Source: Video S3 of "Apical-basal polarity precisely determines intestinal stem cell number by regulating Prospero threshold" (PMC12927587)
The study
The authors use lineage tracing and ex vivo live imaging of dissected pupal midguts to ask how cell polarity, Notch signalling and the cell-fate determinant Prospero (Pros) influence the divisions and fates of pupal intestinal stem cells and their daughters.

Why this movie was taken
Earlier work reported that losing Notch changes which cell types a stem cell lineage ends up with, but not how they arise. Here Notch is knocked down by RNAi in the lineage with the temperature-inducible progenitor driver esg-Gal4 tub-Gal80ts (30°C from white pupa), with imaging at about 50 h after pupal formation. Red is membrane-targeted tdTomato in esg-lineage cells; green is Pros:GFP, a GFP knock-in at the endogenous pros gene. Left panel: merge; right panel: Pros:GFP alone. Confocal z-stacks (2 µm steps) were taken every 60 s at 25°C; the printed clock runs to about 1 h 49 min. Scale bar 10 µm.

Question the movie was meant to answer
When Notch is knocked down, do the cells of this lineage divide, and how is Pros:GFP distributed during and after any division?

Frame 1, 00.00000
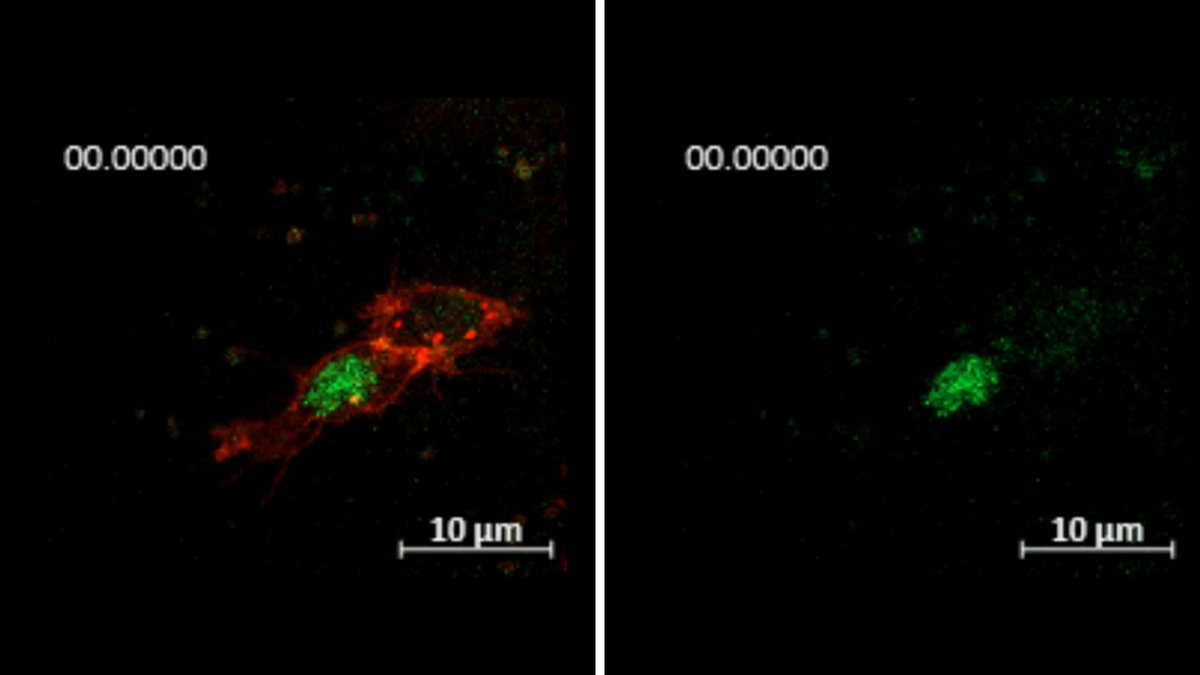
The system is a pair of stem-cell-lineage cells in the pupal midgut, where progenitors build the adult epithelium's first stem cells and enteroendocrine cells. Pros is a homeodomain transcription factor that promotes enteroendocrine fate. In earlier work on this tissue, a pupal stem cell produces a Pros-positive daughter, which divides once into two enteroendocrine cells, while Notch signalling between neighbours keeps the other daughter Pros-negative and stem-like. With Notch knocked down, that restraint should weaken, and the lineage is known to shift toward enteroendocrine fate. The movie asks whether this happens through divisions, and how Pros is shared when a cell divides.

At the start the two cells touch along a shared border and are probably sisters, though their birth was not filmed. They already differ: one carries strong Pros:GFP packed into an oval nucleus, while its neighbour has only a faint haze in its nuclear region, either low Pros or little more than background. Both appear to be in interphase, because the Pros-high cell keeps its signal confined to the nucleus and tdTomato outlines elongated, unrounded bodies with thin protrusions. So reduced Notch has not made Pros equal in this pair, at least not yet.

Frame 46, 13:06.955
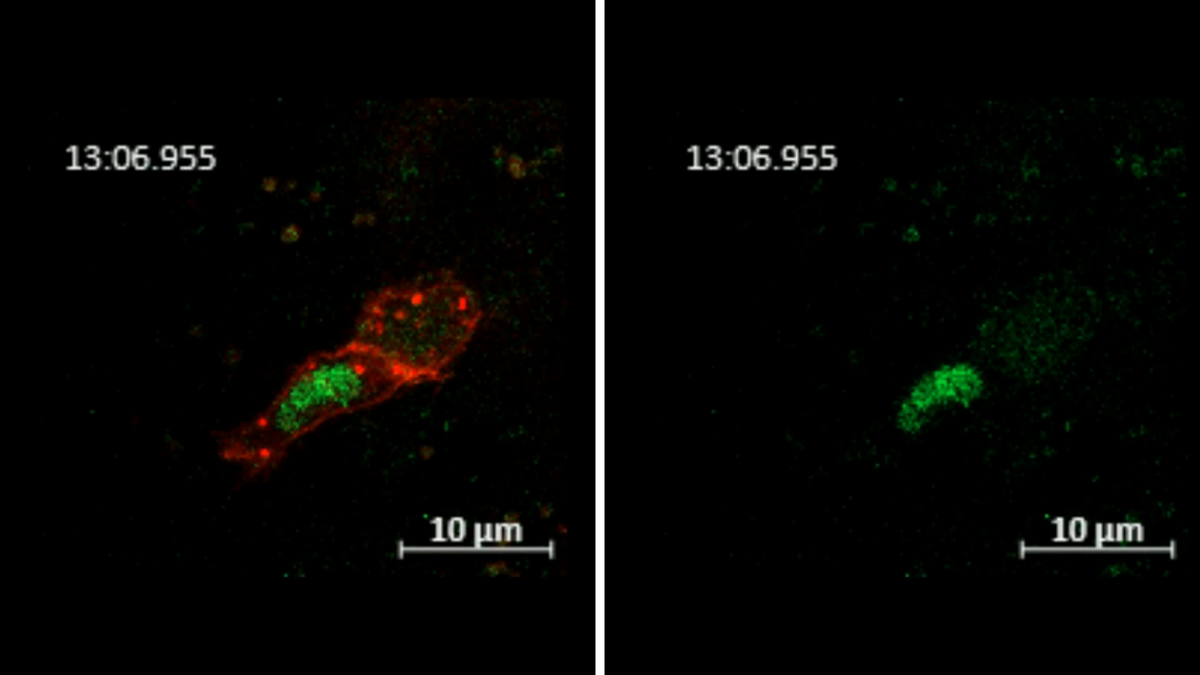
The Pros-low cell is pulling in its protrusions and becoming more compact, which could be early rounding for mitosis or ordinary shape change in a motile progenitor. For about eight minutes it keeps its tapered, angular outline. By 10 minutes its pointed far end has shortened, and by 13 minutes tdTomato traces a squatter body, still uneven at its surface and still joined to its neighbour along a broad border. In other animal cells, rising cortical tension and loosened adhesion round a cell before the spindle forms; the border here has not yet loosened, so the shape alone does not decide. Its weak Pros:GFP does not decide either: it stays a faint haze of about the same total brightness, with no sharp nuclear edge to lose, so it cannot report whether the nuclear envelope is intact.

The Pros-high cell stays elongated and keeps Pros in its nucleus, so it is still in interphase. Its nucleus has lengthened and curved, probably because it is deforming within the narrow cell body, with no sign of Pros being released. The two cells are therefore not matched in shape change.

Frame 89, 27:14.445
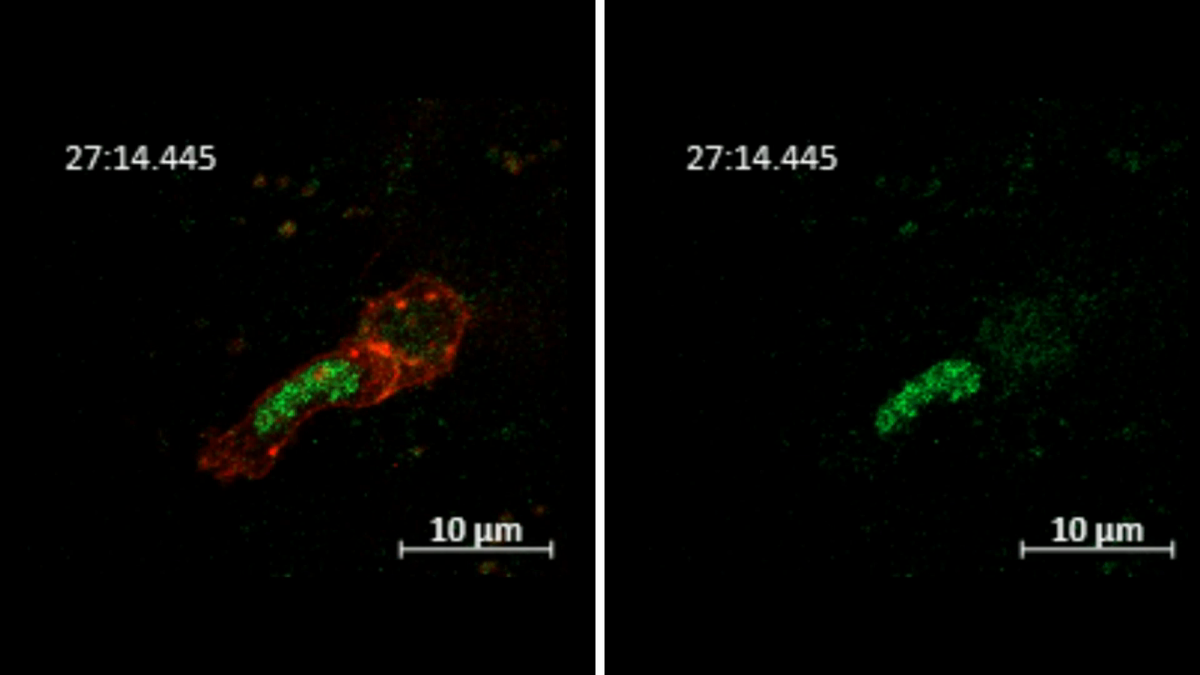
Neither cell divides over these 14 minutes, and nothing yet shows that the Pros-low cell is in mitosis. tdTomato shows it staying compact but changing between rounded and angular outlines, with small spikes around 17 minutes, rather than holding a smooth mitotic sphere. It shows no elongation or cleavage furrow, and it keeps its broad border with the neighbour. Ordinary shape change fits best; a slow early mitosis is still possible, because stem cells in the adult fly gut take about 43 minutes on average to complete mitosis [PMC6277200]. Its Pros:GFP remains a faint haze, too weak to show whether the nuclear envelope is intact.

The Pros-high cell is clearly still in interphase, with Pros confined to the nucleus. Its far end keeps remodelling, forked at 20–22 minutes and blunter by 27, probably through actin-driven protrusion. The nucleus shortens and then stretches into a curved rod, probably following the bending cell body. The Pros difference between the two cells persists despite Notch knockdown.

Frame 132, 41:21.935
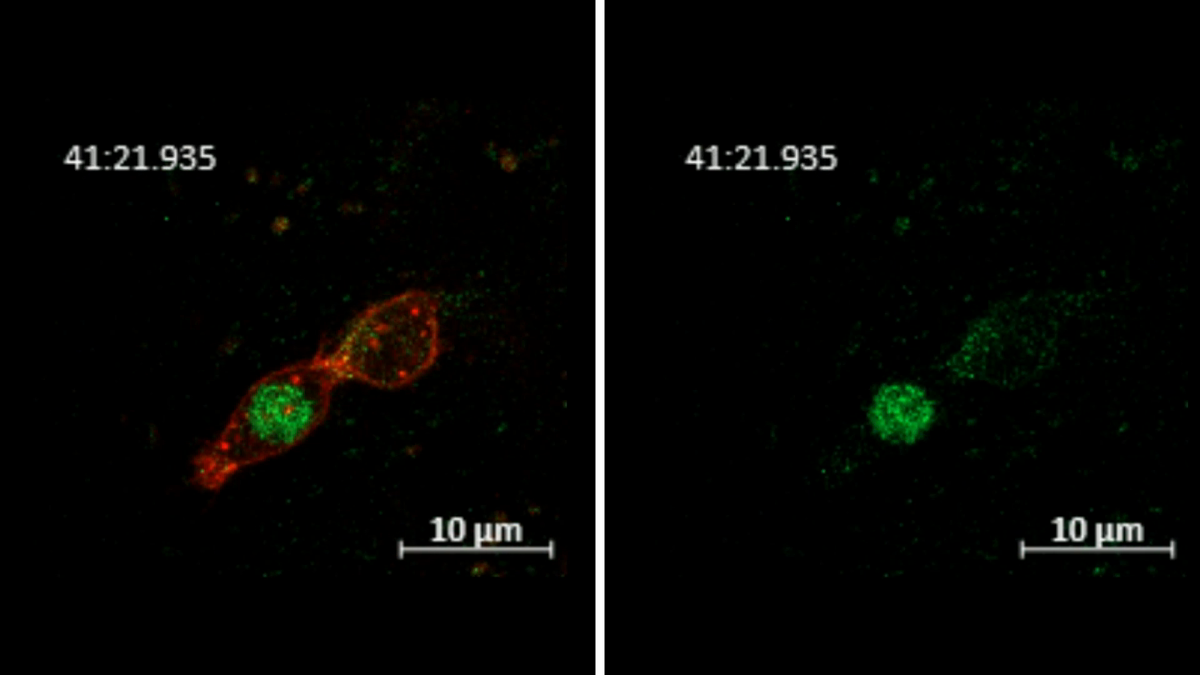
The Pros-high cell's nucleus relaxes over these 14 minutes from a curved rod into a compact oval by about 34–36 minutes, and into a near sphere by 41. The cell body has widened around the nucleus, so squeezing has probably eased. Nuclear rounding can also precede mitosis, but Pros remains sharply nuclear and the cell still tapers at both ends, so nothing shows that division has begun.

The two cells are also loosening their contact: the broad shared border shrinks, mostly after 36 minutes, to a narrow neck where tdTomato concentrates. They remain attached; this is remodelling between existing cells, not a cleavage furrow.

The Pros-low cell becomes smooth and teardrop-shaped, still undivided, and its Pros starts to change place. Until about 36 minutes the faint Pros:GFP fills the middle of the cell; from 38 minutes the middle dims while the signal gathers at the edge, strongest toward the neck. tdTomato bleed-through at the bright neck may add to the edge signal, but would not empty the middle, so a real move to the cortex is likely. In fly neuroblasts, Pros's carrier Miranda forms a one-sided cortical crescent just after the nuclear envelope breaks down [PMC5783611], so this may be the start of a polarised mitosis.

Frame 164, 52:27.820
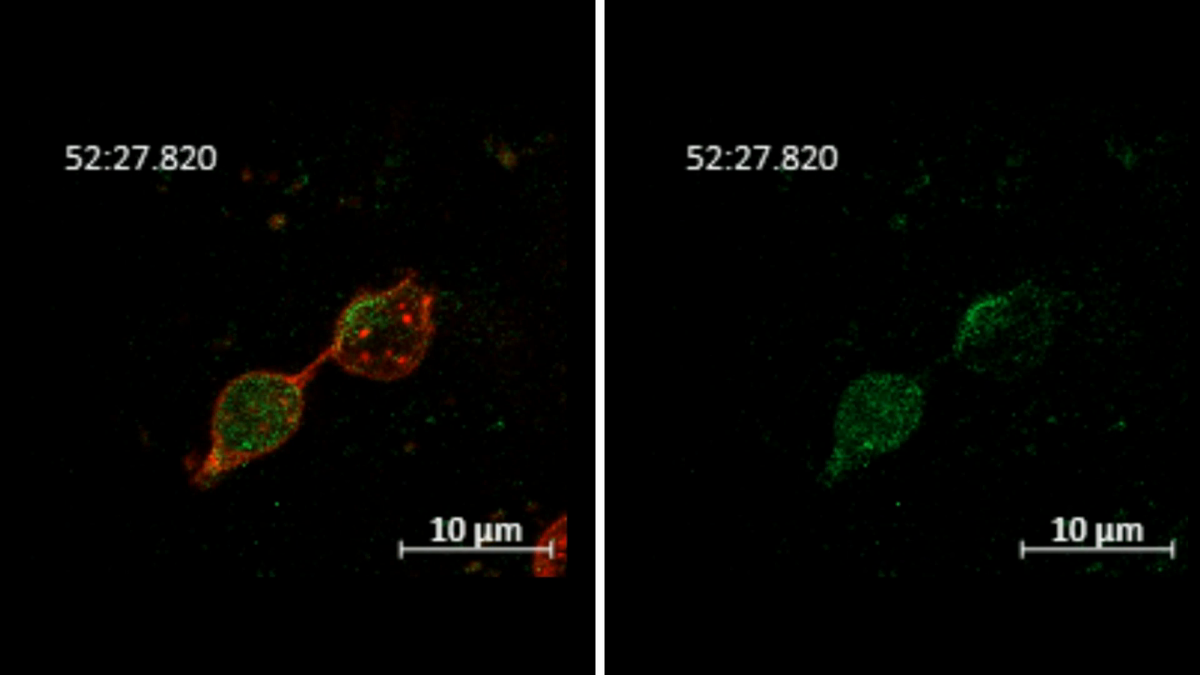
The Pros-high cell enters mitosis. Its Pros:GFP is still confined to the nucleus at 42 minutes; one minute later it has spread through most of the cell with only a residual bright patch, and by 45 minutes it is even, reaching into the tapered far end. This sudden release is best explained by nuclear envelope breakdown. The summed signal falls by only about a sixth while its brightness drops by half or more, so dilution of the same Pros into a larger volume explains most of the dimming. The cell then rounds up, so the earlier nuclear rounding was probably a prelude to division. Pros forms no clear crescent in this cell.

In the Pros-low cell, Pros:GFP is a line along the neck-side cortex by 42–43 minutes and a sharp arc from about 46. By then it has moved up onto the side of the cell, roughly at right angles to the direction of the sister. tdTomato is not similarly enriched along the arc, so bleed-through is now unlikely. The cell's summed Pros:GFP also climbs, so more Pros may be accumulating, although gathering into one place or focal plane would also help. By analogy with neuroblasts, this suggests a polarised mitotic cell, so the two cells have probably entered mitosis within minutes of each other, but no furrow has appeared.

As both bodies compact, their contact stretches into a thin tether, at times two parallel membranes. Neither cell has divided.

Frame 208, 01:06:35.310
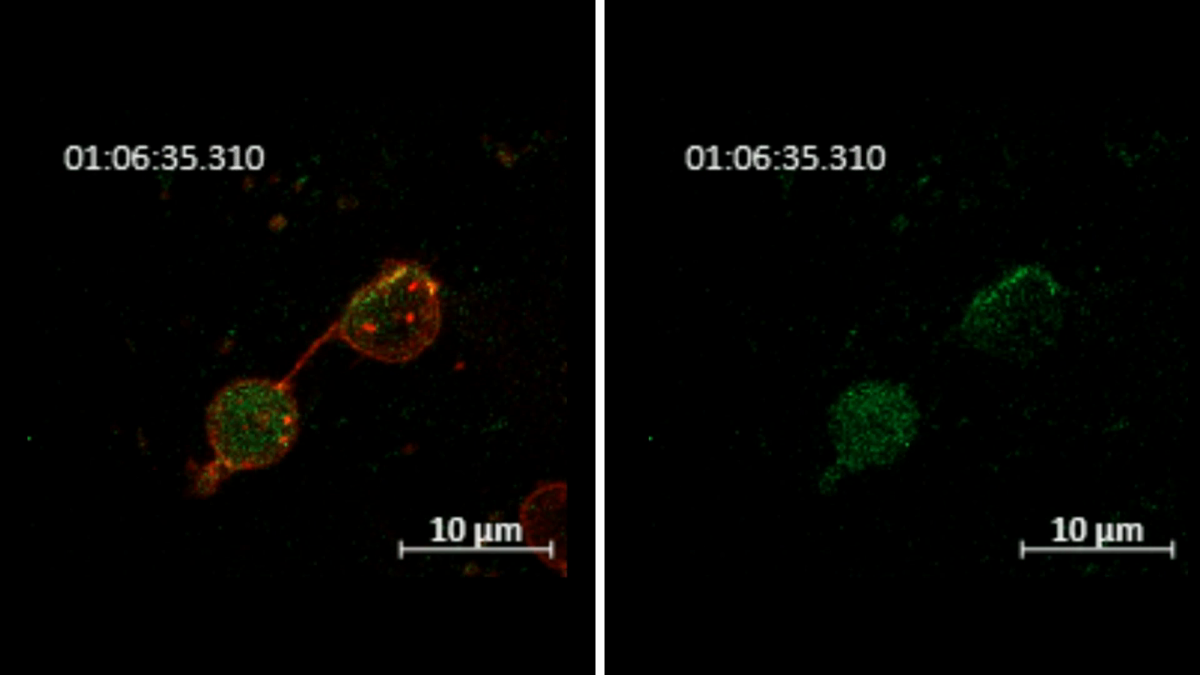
The Pros-high cell remains in mitosis without dividing. About 23 minutes after its Pros:GFP was released, the signal still fills the cell evenly, with no new nucleus and no lasting cortical crescent, while the body rounds into a near sphere by 66 minutes and its tapered far end narrows to a short stalk. It is probably in prometaphase or metaphase, but neither spindle nor chromosomes are labelled.

The Pros-low cell keeps Pros on one side, but the domain is slowly turning. It broadens into a cap at 54–58 minutes, becomes patchier around 60–65 without disappearing, and by 66 minutes has extended over the apex, with its centre more than 90° round from the sister. This looks more like a gradual shift than loss and reassembly. The polarity axis may be turning within the cortex, as mitotic stem cells in the adult gut often re-orient [PMC6277200]; out-of-plane rotation could contribute. Small blebs near the apex show active membrane remodelling. tdTomato is now enriched there too, so folded membrane may exaggerate the latest arc. No furrow forms.

The tether between the cells lengthens and thins as their bodies draw apart, yet they stay connected.

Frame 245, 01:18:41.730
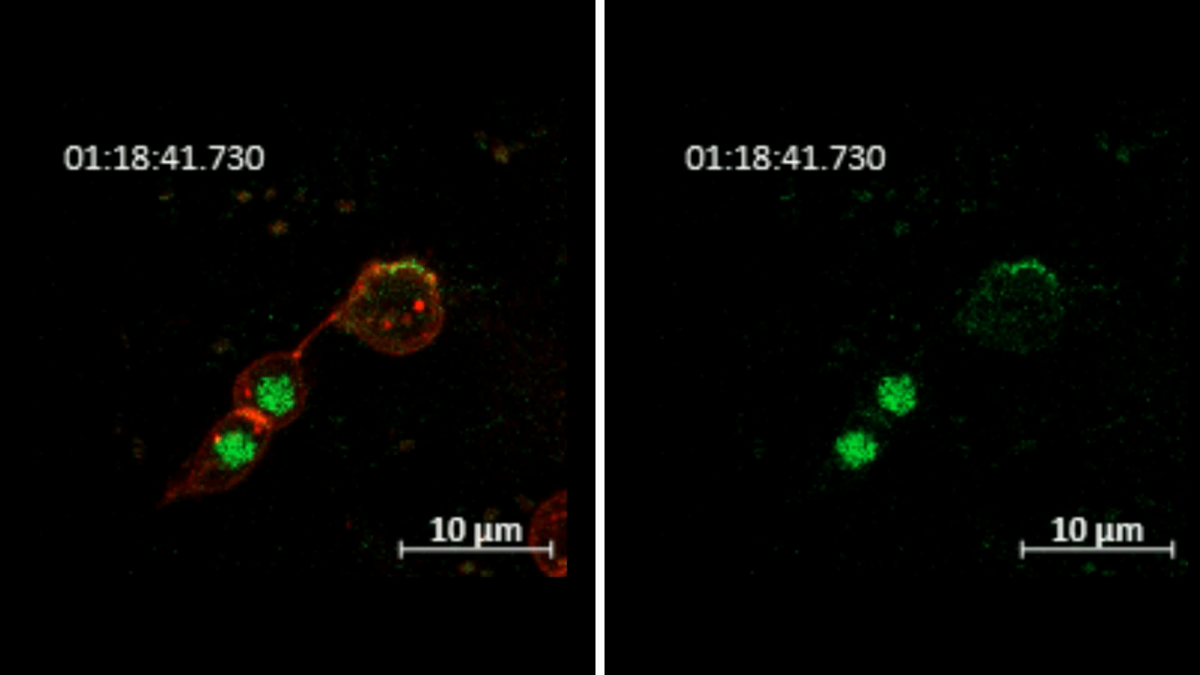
The Pros-high cell divides and gives Pros to both daughters about equally. It elongates just before 69 minutes, a furrow cuts across its middle at about 69–70, roughly 26 minutes after Pros:GFP left the nucleus, and tdTomato outlines two similar-sized bodies by about 71. Pros is evenly spread in both halves during cleavage, begins to concentrate centrally at about 74 minutes, and fills two bright, compact nuclei by 77. The daughters' summed signals stay within about 10% of each other. The speed and near synchrony fit nuclear envelopes reforming and importing the inherited Pros. Their combined signal also rises by about a third as the nuclei fill; compaction may make Pros project brighter, but some new protein cannot be excluded. tdTomato brightens at the border between the daughters, where they are probably building a new contact. This matches the symmetric division known to produce two enteroendocrine cells, although their fate is not shown here.

The Pros-low cell remains undivided, and its Pros now holds a sharper, steadier cortical arc over the apex, turned mostly away from its sister. tdTomato partly overlaps it. If this cell cleaves across that axis, one daughter would inherit most of the cortical Pros. The thin tether now joins it to the nearer new daughter.

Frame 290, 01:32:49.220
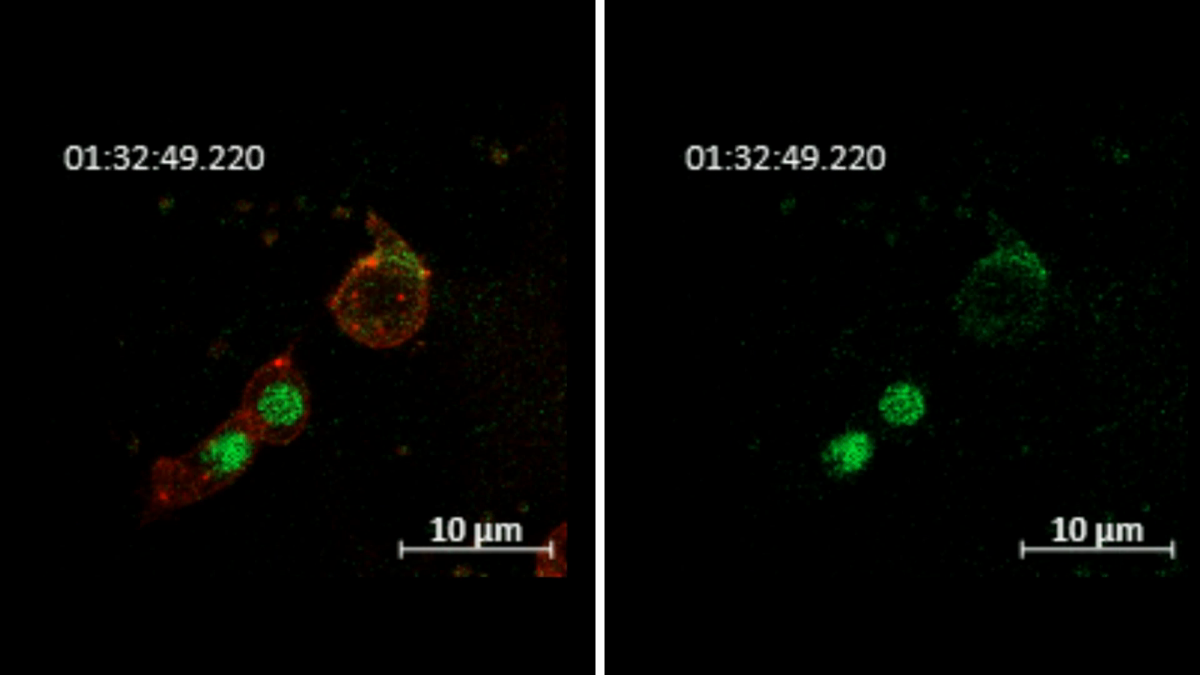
The two new daughters settle into interphase, each keeping a similar, strongly nuclear Pros signal. Their Pros-filled nuclei swell modestly, as expected when chromatin decondenses and nuclear import continues. The outer daughter broadens its tapered end into a blunt, tdTomato-rich process, probably by respreading after mitosis. The daughters remain in contact, but tdTomato at their border becomes less intense as the fresh membrane there is remodelled.

The tether to the Pros-low cell thins steadily from about 84 minutes and by 90–92 is at the limit of detection, with pointed stubs facing each other. Faint beads still lie along the same line, so it has probably thinned rather than snapped, as expected if membrane is being drawn back into the two bodies.

The Pros-low cell still shows no furrow. Its Pros stays one-sided and turns a little further, until by 93 minutes it faces almost directly away from the sister; it also looks broader and less crisp as a membrane protrusion grows over that pole. The lasting polarity supports a slow or delayed mitosis, but renewed protrusion there, without visible nuclear or spindle markers, leaves its cell-cycle stage uncertain.

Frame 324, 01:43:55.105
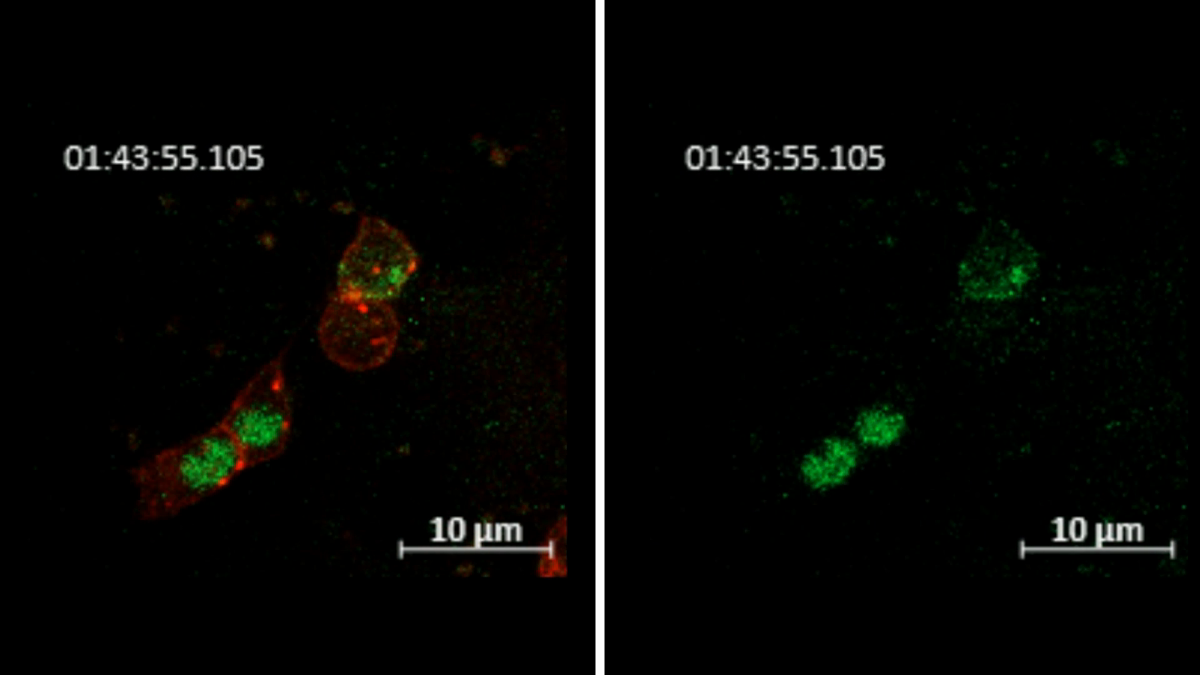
The Pros-low cell finally divides, and it does so asymmetrically. A furrow pinches it at about 1 h 38–39 min, and tdTomato outlines two bodies of broadly similar size by 1 h 40–42 min. The cleavage plane separates the Pros-bearing pole from the rest, so the daughter farther from the earlier pair inherits nearly all the detectable Pros:GFP. The other keeps only a faint haze, no brighter than another tdTomato-labelled cell nearby that has no visible Pros. Pros lines the first daughter's cortex, then by 1 h 44 min fills more of its interior with a bright patch to one side, probably starting to leave the cortex; a reformed nucleus is not yet clear.

The division indicates that the Pros arc marked a slow, polarised mitosis, lasting about 55 minutes from first clear arc to furrow. Unequal Pros inheritance can therefore still occur under Notch knockdown, though RNAi may be incomplete and later fates are untested.

The earlier pair keep Pros in enlarging nuclei. The tether is again visible as a faint strand at 1 h 34–37 min and is lost as the cell starts to furrow, leaving a pointed stub on the nearer daughter.

